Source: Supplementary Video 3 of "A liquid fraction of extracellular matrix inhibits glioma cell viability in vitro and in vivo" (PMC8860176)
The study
The authors prepare a saline-soluble, concentrated liquid fraction of extracellular matrix from decellularised pig urinary bladder (ECM-SF) and test what it does to glioma cells in culture and to gliomas in rats.

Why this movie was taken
It is part of a caspase activity test comparing primary human glioma cells (0319, 1119) with the non-neoplastic brain cell line HMC3. Here the cells are probably 0319, plated in a 12-well plate, left to attach overnight, then given medium with 3 mg/mL ECM-SF and 1.5 uM NucView 488. Green is NucView 488, a reagent that becomes fluorescent when cleaved by active caspase-3 (caspase-7 can also cleave it) and is read as nuclear signal. Single field, green only; one image every 10 min for 12 h (73 frames). No clock or scale bar.

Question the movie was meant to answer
Is there caspase-3 activity in these cells during exposure to ECM-SF, and if so, when and in how many cells?

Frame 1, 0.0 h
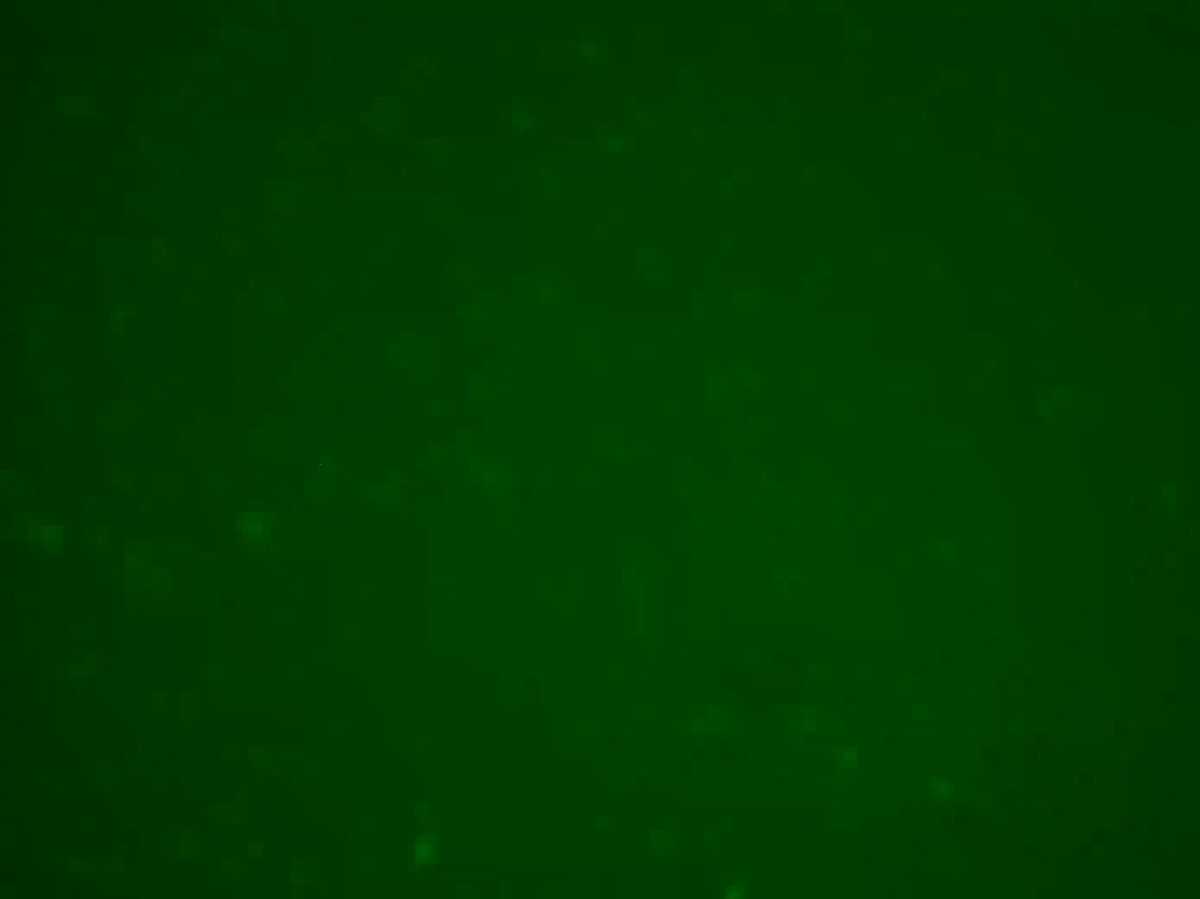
Patient-derived glioma cells, probably line 0319, have attached overnight and now sit in medium containing ECM-SF, the soluble matrix fraction, and the caspase substrate NucView 488. In a living cell caspase-3 is held as an inactive precursor. Death signals from damaged mitochondria or death receptors lead initiator caspases to cleave it, and the active enzyme then cuts many proteins and dismantles the cell. NucView enters intact cells as a DNA dye masked by a short caspase-recognition peptide; once cleaved, the dye binds DNA and lights the nucleus. The experiment asks whether ECM-SF pushes these cells over that threshold, how soon, and how many of them.

At the start, the population shows little sign of caspase-3 activity: no nuclei stand out brightly, and only a few weak, scattered spots rise above a diffuse haze, probably medium and uncleaved reagent. The frame is out of focus, so a few small positive nuclei could be blurred into weak patches and this is only a rough baseline. The spots could be a few cells already dying from plating or normal turnover, or autofluorescent cells and debris; one frame cannot separate these. Fainter patches may be cell bodies with low background fluorescence. Because cells without caspase activity are nearly invisible here, the total cell number is unknown and a responding fraction cannot be calculated.

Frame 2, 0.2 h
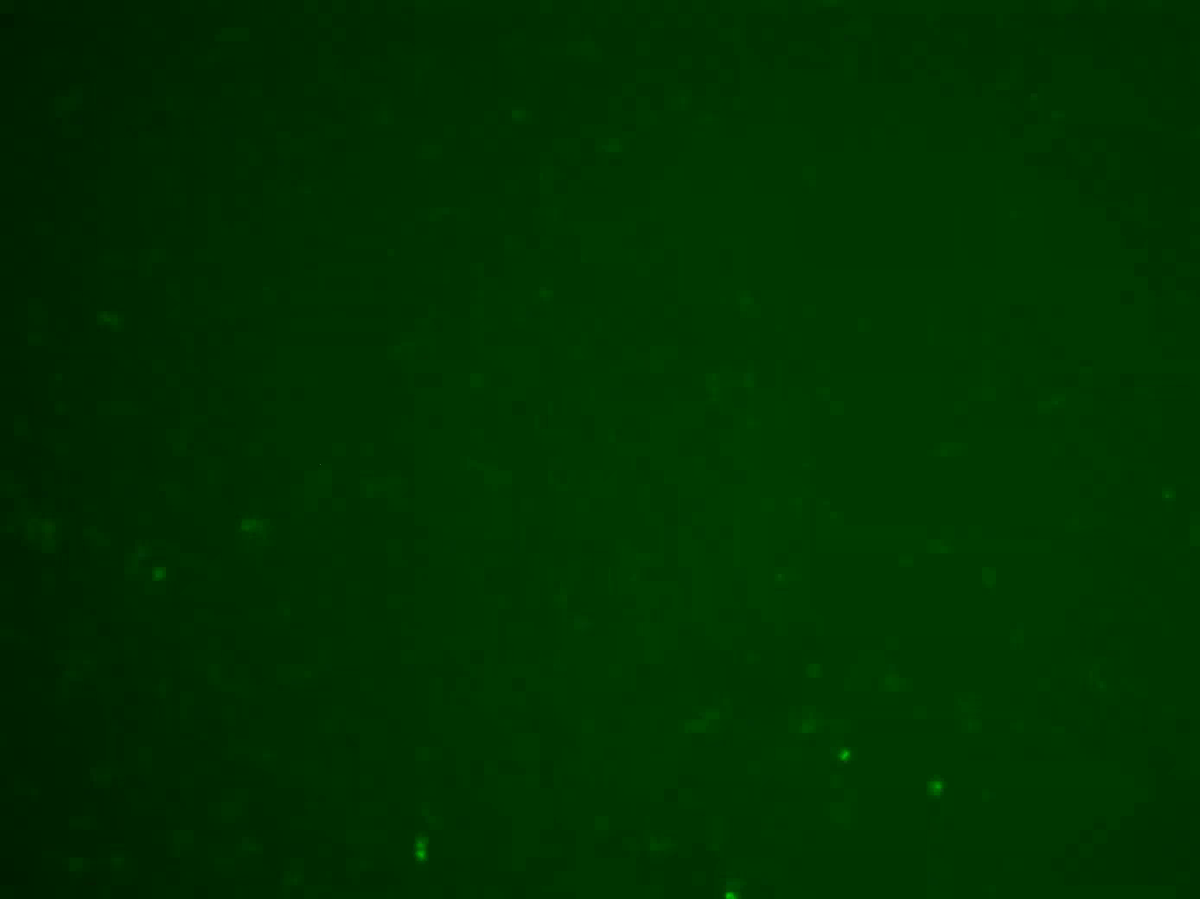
The glioma cells show no clear wave of caspase-3 activation in the first ten minutes or so. Most of the brighter spots were already present at the start. They now look smaller and sharper while the surrounding haze has dimmed, so a focus shift can explain their apparent brightening without any new cleavage of NucView. One compact spot has become distinct within a previously faint patch, and could be a single cell starting to unmask the dye, but it could equally be a dying cell or debris coming into focus.

Such a quiet start is plausible: in other cells, apoptotic signalling usually takes longer than this to build up to executioner caspase activation. Cells already bright this early were therefore probably damaged before ECM-SF could act, through plating or normal turnover. NucView also needs time to enter cells and be cleaved, so the lack of signal cannot yet show that the cells resist ECM-SF.

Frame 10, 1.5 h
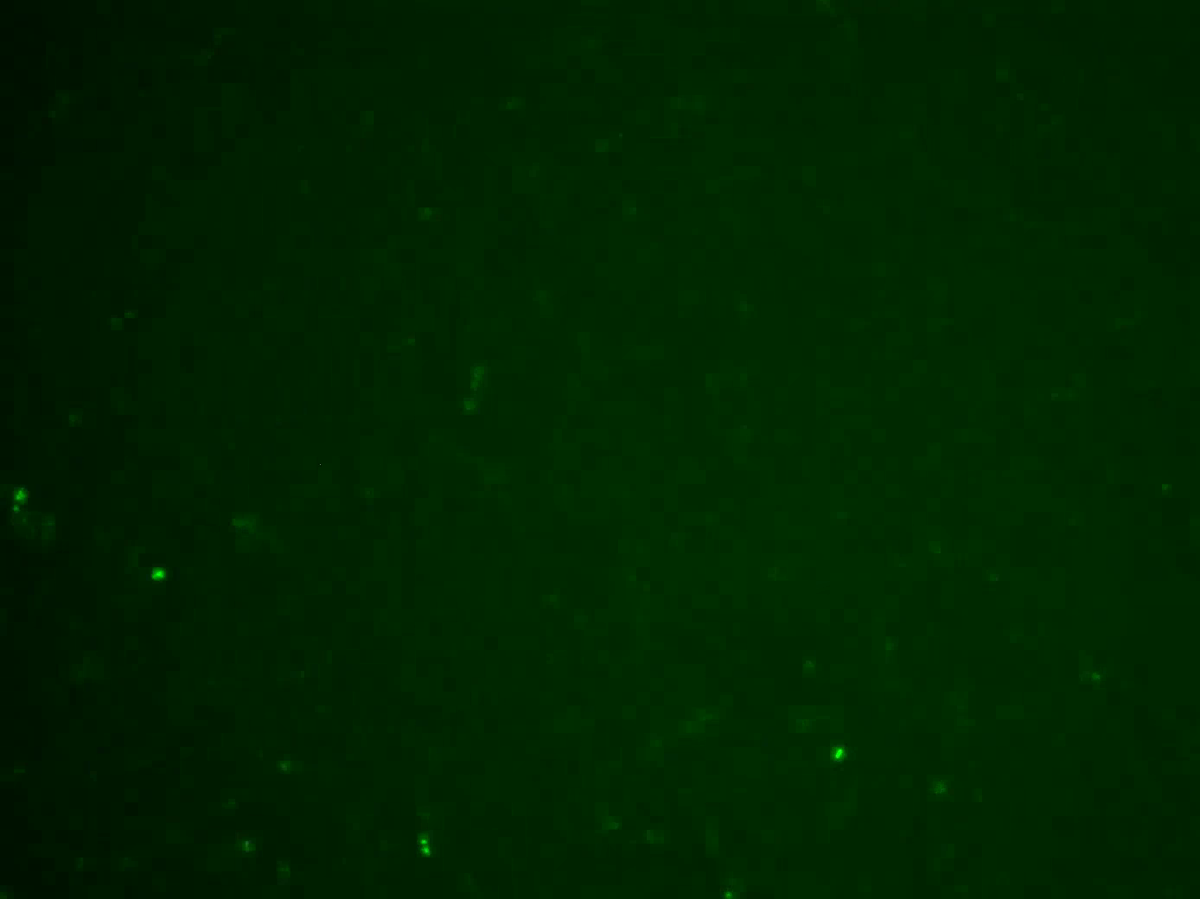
A few glioma cells are now probably crossing into caspase-3 activation, one by one rather than as a wave. The compact spot left uncertain at 0.2 h has kept brightening for over an hour while the surrounding haze dims, which favours continuing NucView cleavage and DNA binding over a passing focus shift. At one edge of the field, a cell lights up by about 0.7 h and then strengthens into a paired signal. Near the centre, a faint elongated cluster emerges more slowly, and a few weak spots join lower down. The paired and clustered signals could be fragmenting nuclei or neighbouring cells; the detail is too coarse to tell.

Such staggered onset is typical of apoptosis in other cells, because each crosses the mitochondrial or initiator-caspase threshold at its own time. Several early spots hold steady or fade, so they were probably already dying cells or debris. Without an untreated field, these few activations cannot be separated from background death and assigned to ECM-SF.

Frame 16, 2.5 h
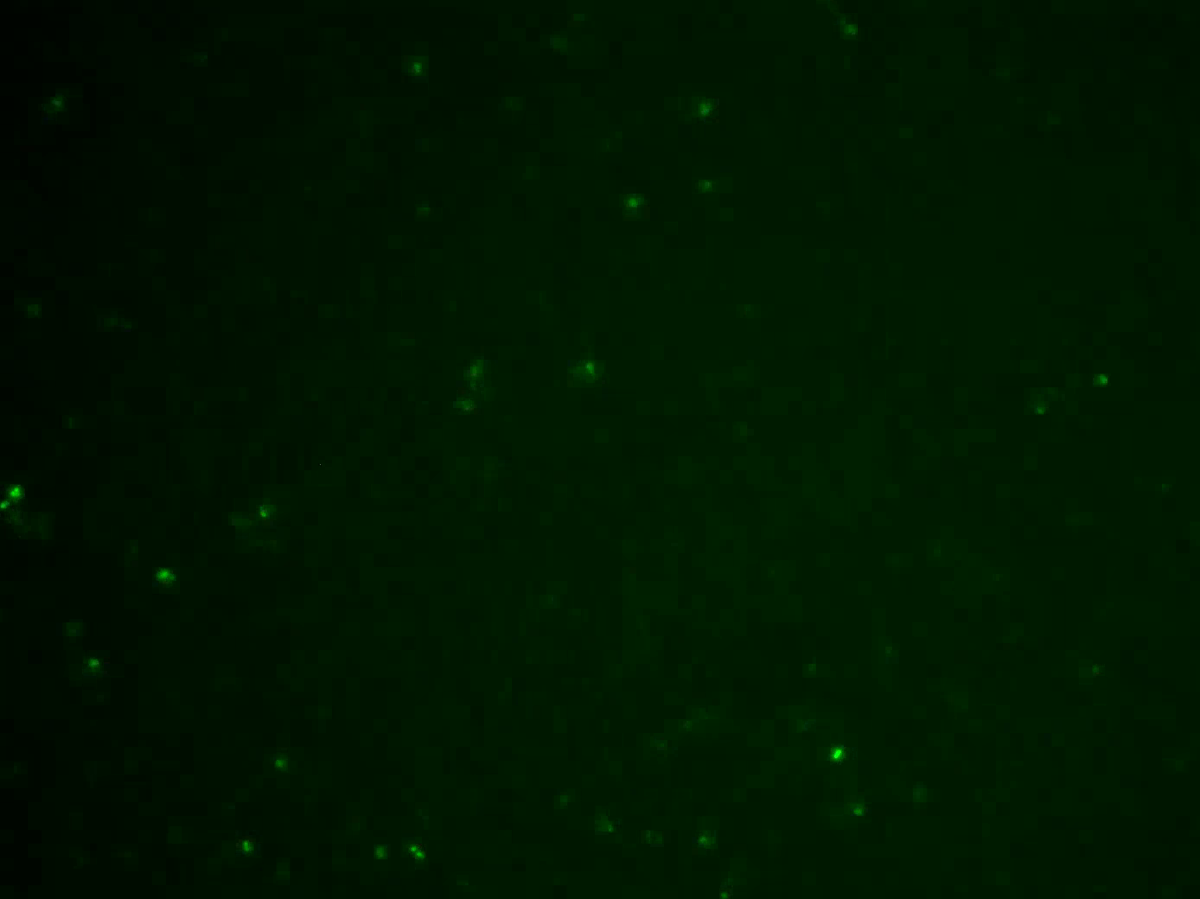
The glioma cells are now switching on caspase-3 at a faster pace: roughly a dozen new NucView-positive nuclei appear across the field, most between about 2.0 and 2.5 h. Many emerge from almost nothing and strengthen over two or three frames, while established signals hold or dim slightly, which argues against refocusing alone. In other cells, executioner activation is abrupt once mitochondria release cytochrome c, so each slower rise here probably includes the time needed for cleaved dye to accumulate on DNA.

The onsets are scattered rather than spreading from neighbour to neighbour, suggesting that cells respond individually to a shared condition. ECM-SF could be that condition, but delayed plating stress or slow NucView entry could also produce this timing, and no untreated field is shown. One early-positive cell lengthens and gains a small side spot near 2.0 h, possibly its nucleus fragmenting. Most faint patches have not lit up, so activation is still limited to a visible subset.

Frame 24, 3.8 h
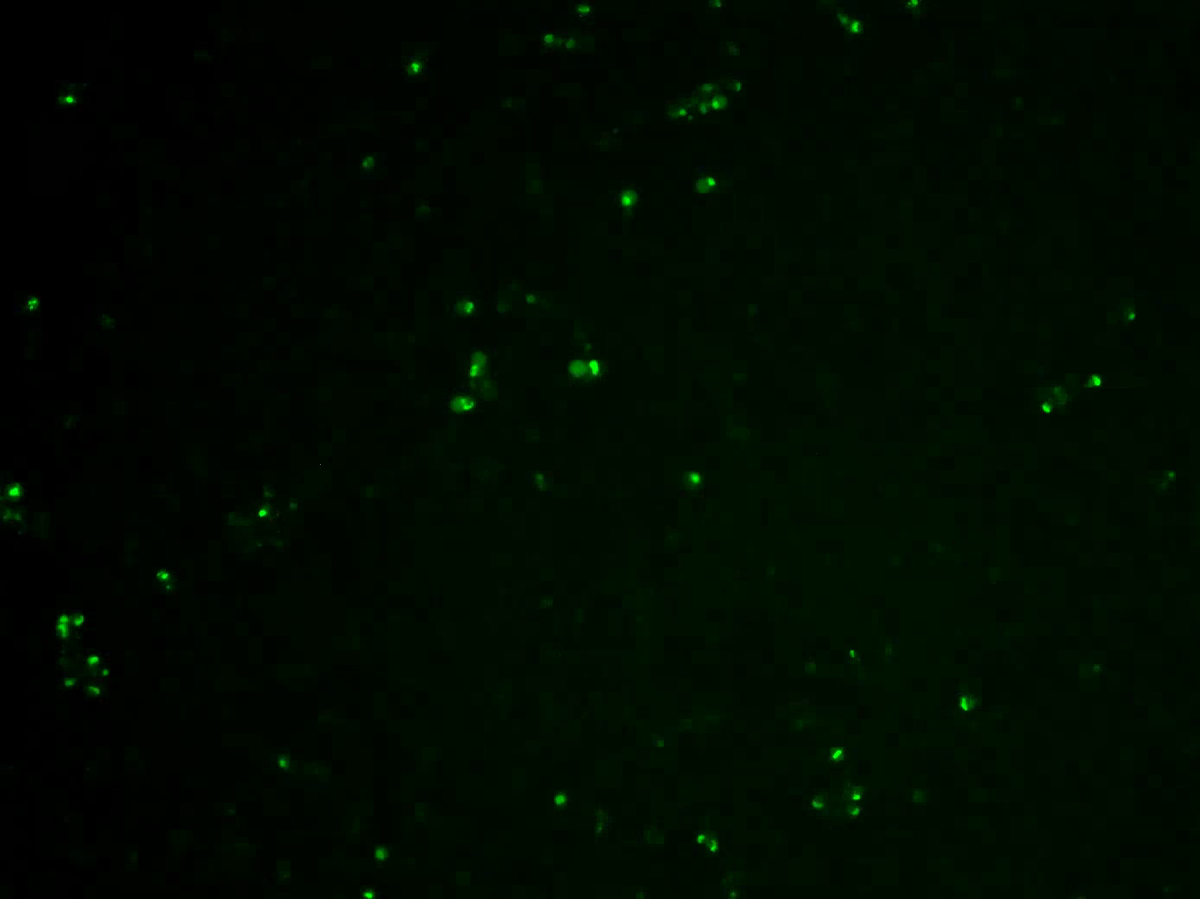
The glioma cells keep entering caspase-3 activation one at a time, while cells that were already positive move into nuclear breakdown. An isolated cell below the centre goes from barely visible at 2.7 h to clearly NucView-positive by 3.0 h, then keeps brightening; others start between about 3.0 and 3.8 h. Several earlier positives resolve into an intensely bright knot beside a paler rounded body, probably condensed chromatin next to less compact nuclear material or a bleb. In other cells, caspase-3 releases the nuclease CAD and activates ROCK1, which drive DNA cutting and blebbing.

Single signals near the upper edge and at lower left become groups of several spots by 3.7 h. These may be apoptotic fragments, but the groups are wide enough to include neighbouring cells, so spots cannot be counted as cells. One lower positive disappears after 3.7 h, perhaps by detaching. The dimmer haze sharpens contrast but cannot explain spots arising at different times. Whether ECM-SF drives this remains untested here.

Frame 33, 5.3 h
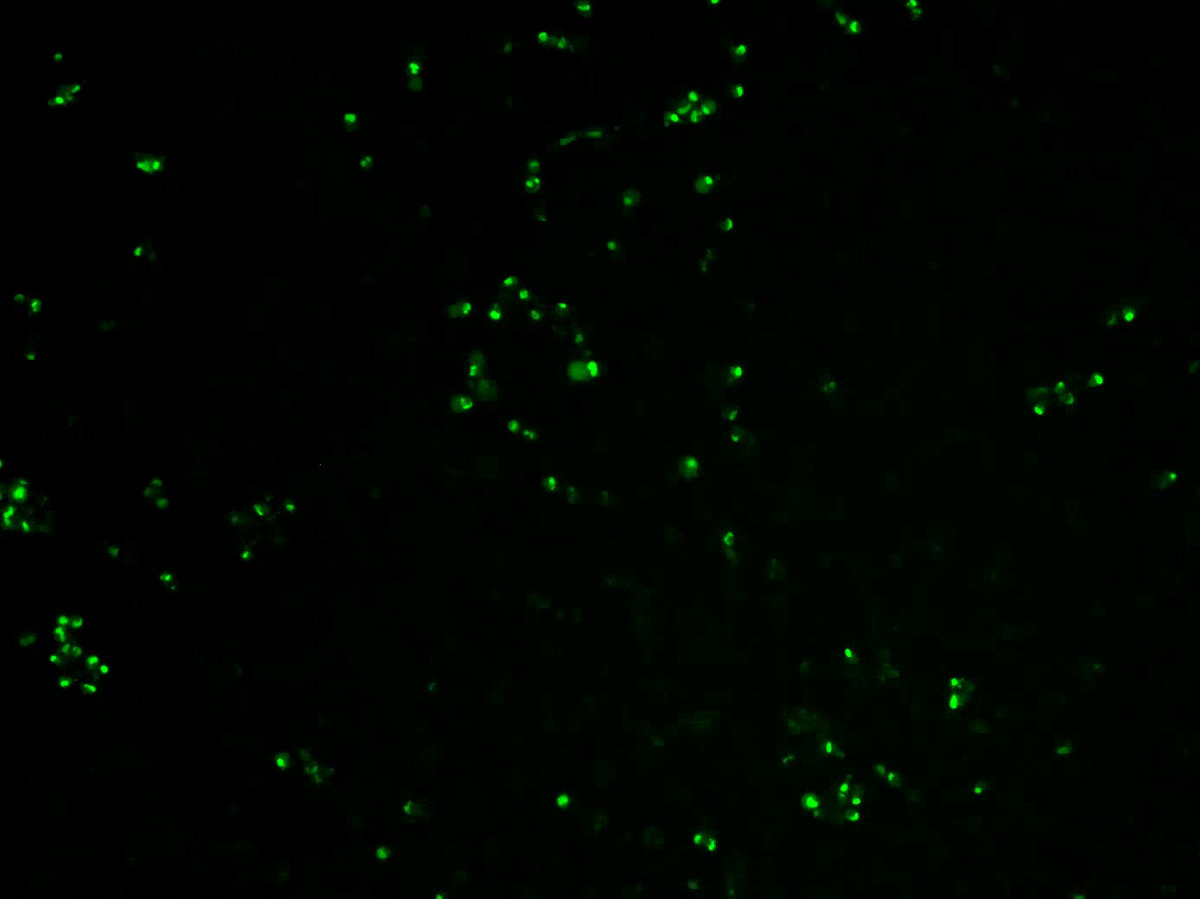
Caspase-3 activation is now spreading through many more of the glioma cells: discrete NucView signals roughly double, with new onsets throughout the interval while most earlier ones persist. One cell toward the upper left shows the sequence clearly. It is barely detectable at 4.8 h, a broad, dim, elongated patch at 5.0 h, and bright compact knots by 5.3 h, probably as cleaved dye accumulates on DNA while the nucleus condenses and perhaps fragments. Such a change fits within about half an hour.

Onsets now look less independent than I suggested at 2.5 h. An arc of about seven spots near the centre lights up within roughly half an hour, from first faint signs at 3.8 h to all visible by 4.3 h, and then strengthens. Across the field, new positives tend to arise closer to existing ones than chance placement would give. Newly born sister cells often die at similar times in other work and lose that similarity within one or two divisions (PMC4461398), so recent shared ancestry could link pairs within the arc, though probably not all of it; shared local conditions could link the rest, and fragments of fewer cells would look similar. The acceleration fits a delayed ECM-SF effect but, without a control, does not establish it.

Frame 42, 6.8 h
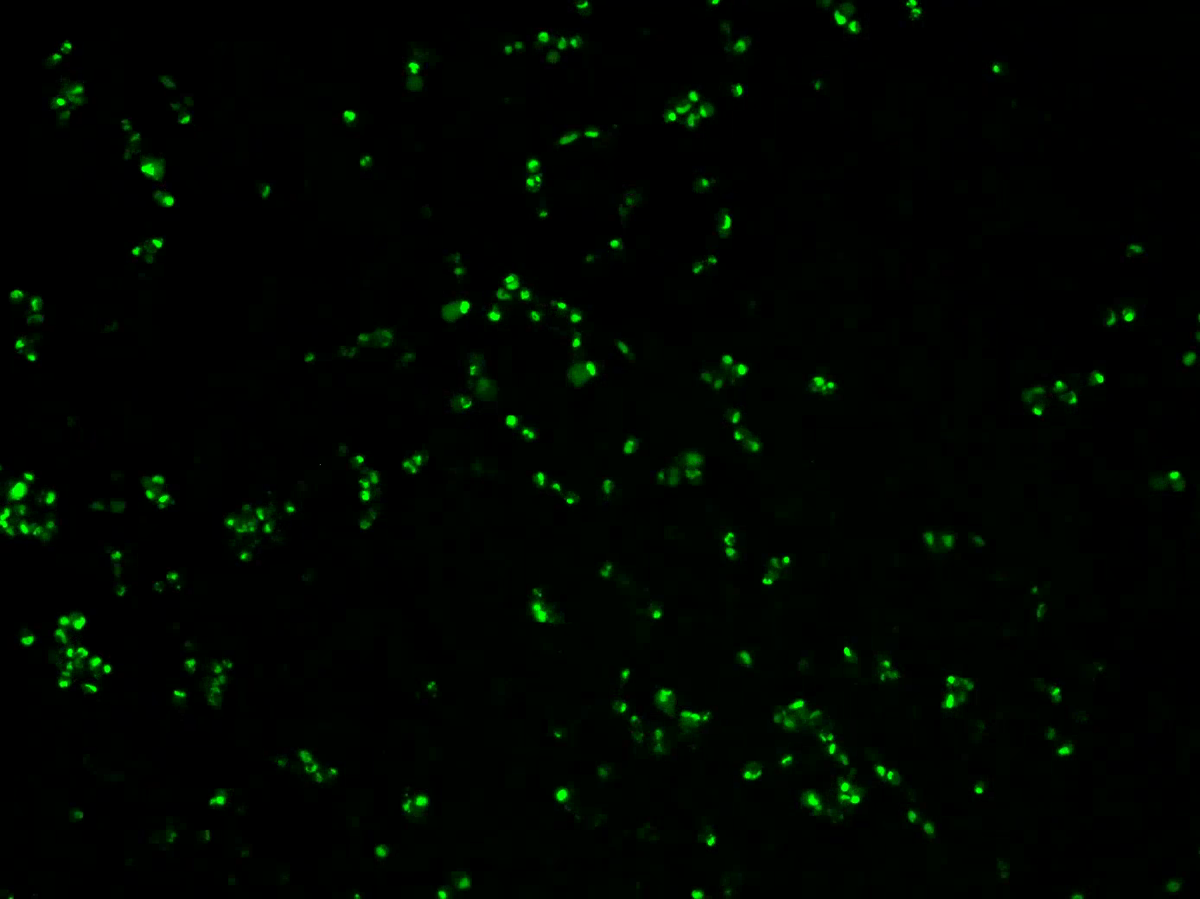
Caspase-3 activation now recruits glioma cells faster than at any earlier time, adding more than a hundred new NucView signals in an hour and a half, and many of the faint patches, especially in the lower centre, prove to be cells. One lower-central patch is a weak spot by 5.7 h, a bright pair by 6.3 h and a compact cluster by 6.8 h. This hour-long rise is slower than the half-hour example at 5.3 h, so cells, or groups firing in sequence, differ in pace.

Recruitment is now widespread rather than confined to established groups. Some new signals extend existing chains, as toward the upper left, but most open previously dark ground, and overall they lie no closer to earlier positives than chance would place them. That fits many cells reaching their own thresholds under a shared stress better than spread of a death signal from dying neighbours.

Most older positives persist because the dye stays on DNA, so the tally is largely cumulative. A few dim, including one left of the lower centre, perhaps through late DNA breakdown, dye leakage or lifting from the focal plane. The sparsely lit upper right may simply hold fewer cells.

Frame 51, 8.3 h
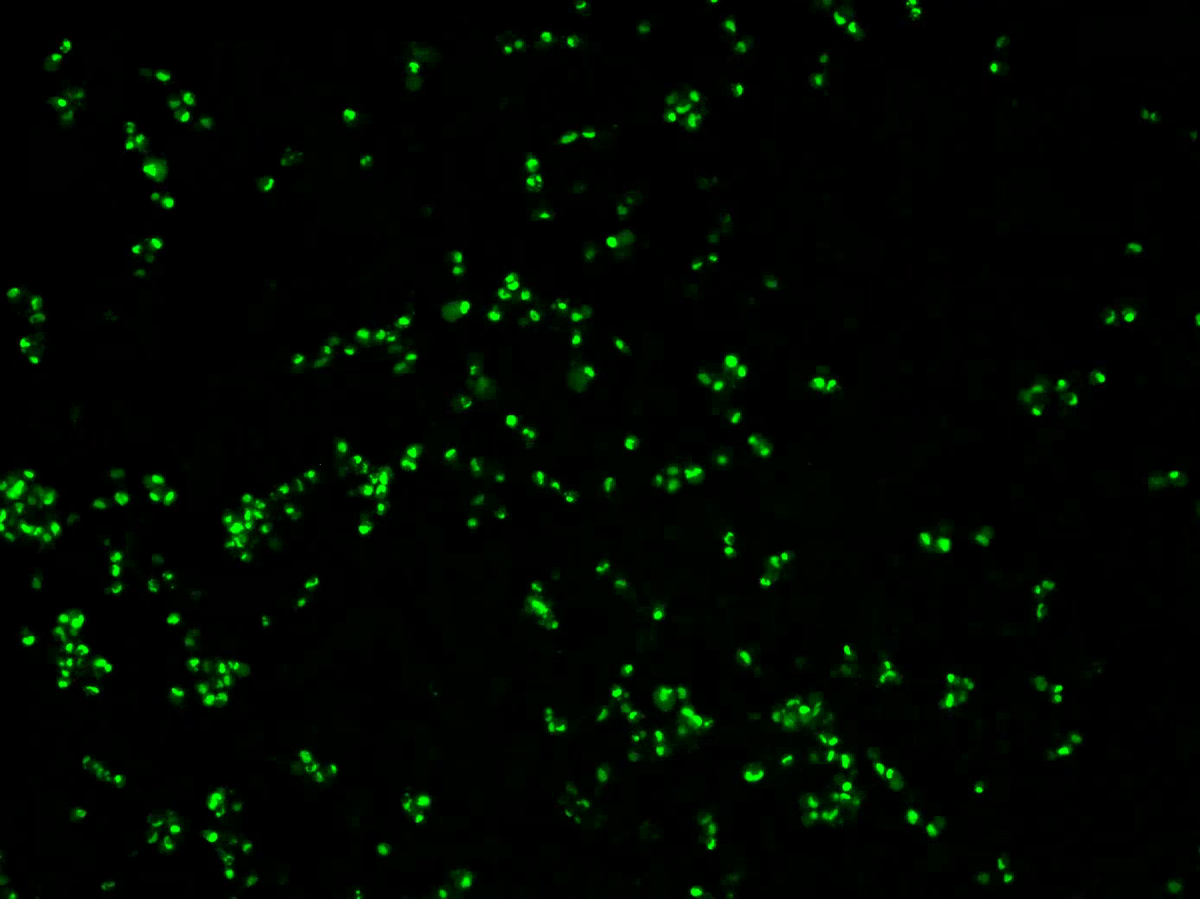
The glioma cells are still entering caspase-3 activation, at a somewhat slower pace than in the previous interval, and now mostly within or beside groups already dying, so clusters fill in faster than new areas light up. A row of cells linking two left-central clusters shows faint NucView signal along its length at 7.0 h and is distinctly positive by 7.7 h; the strand above it, faintly lit slightly earlier, rises over the same period. The row is too long to be fragments of one nucleus, so it is probably a cord of neighbouring cells. Because its faint signals appear nearly together, shared ancestry or local conditions explain it at least as well as relayed death. Those left-side groups change less after about 7.8 h, perhaps because few unactivated cells remain there.

A bright lower-central nucleus gives way after 7.3 h to dimmer, scattered spots. Some of these were already rising beside it while it was intact, which favours its loss while neighbours activate over fragmentation. A small pair appears in the sparse upper right from about 7.8 h, so that area was not empty: late responders, or unlabelled survivors, remain possible.

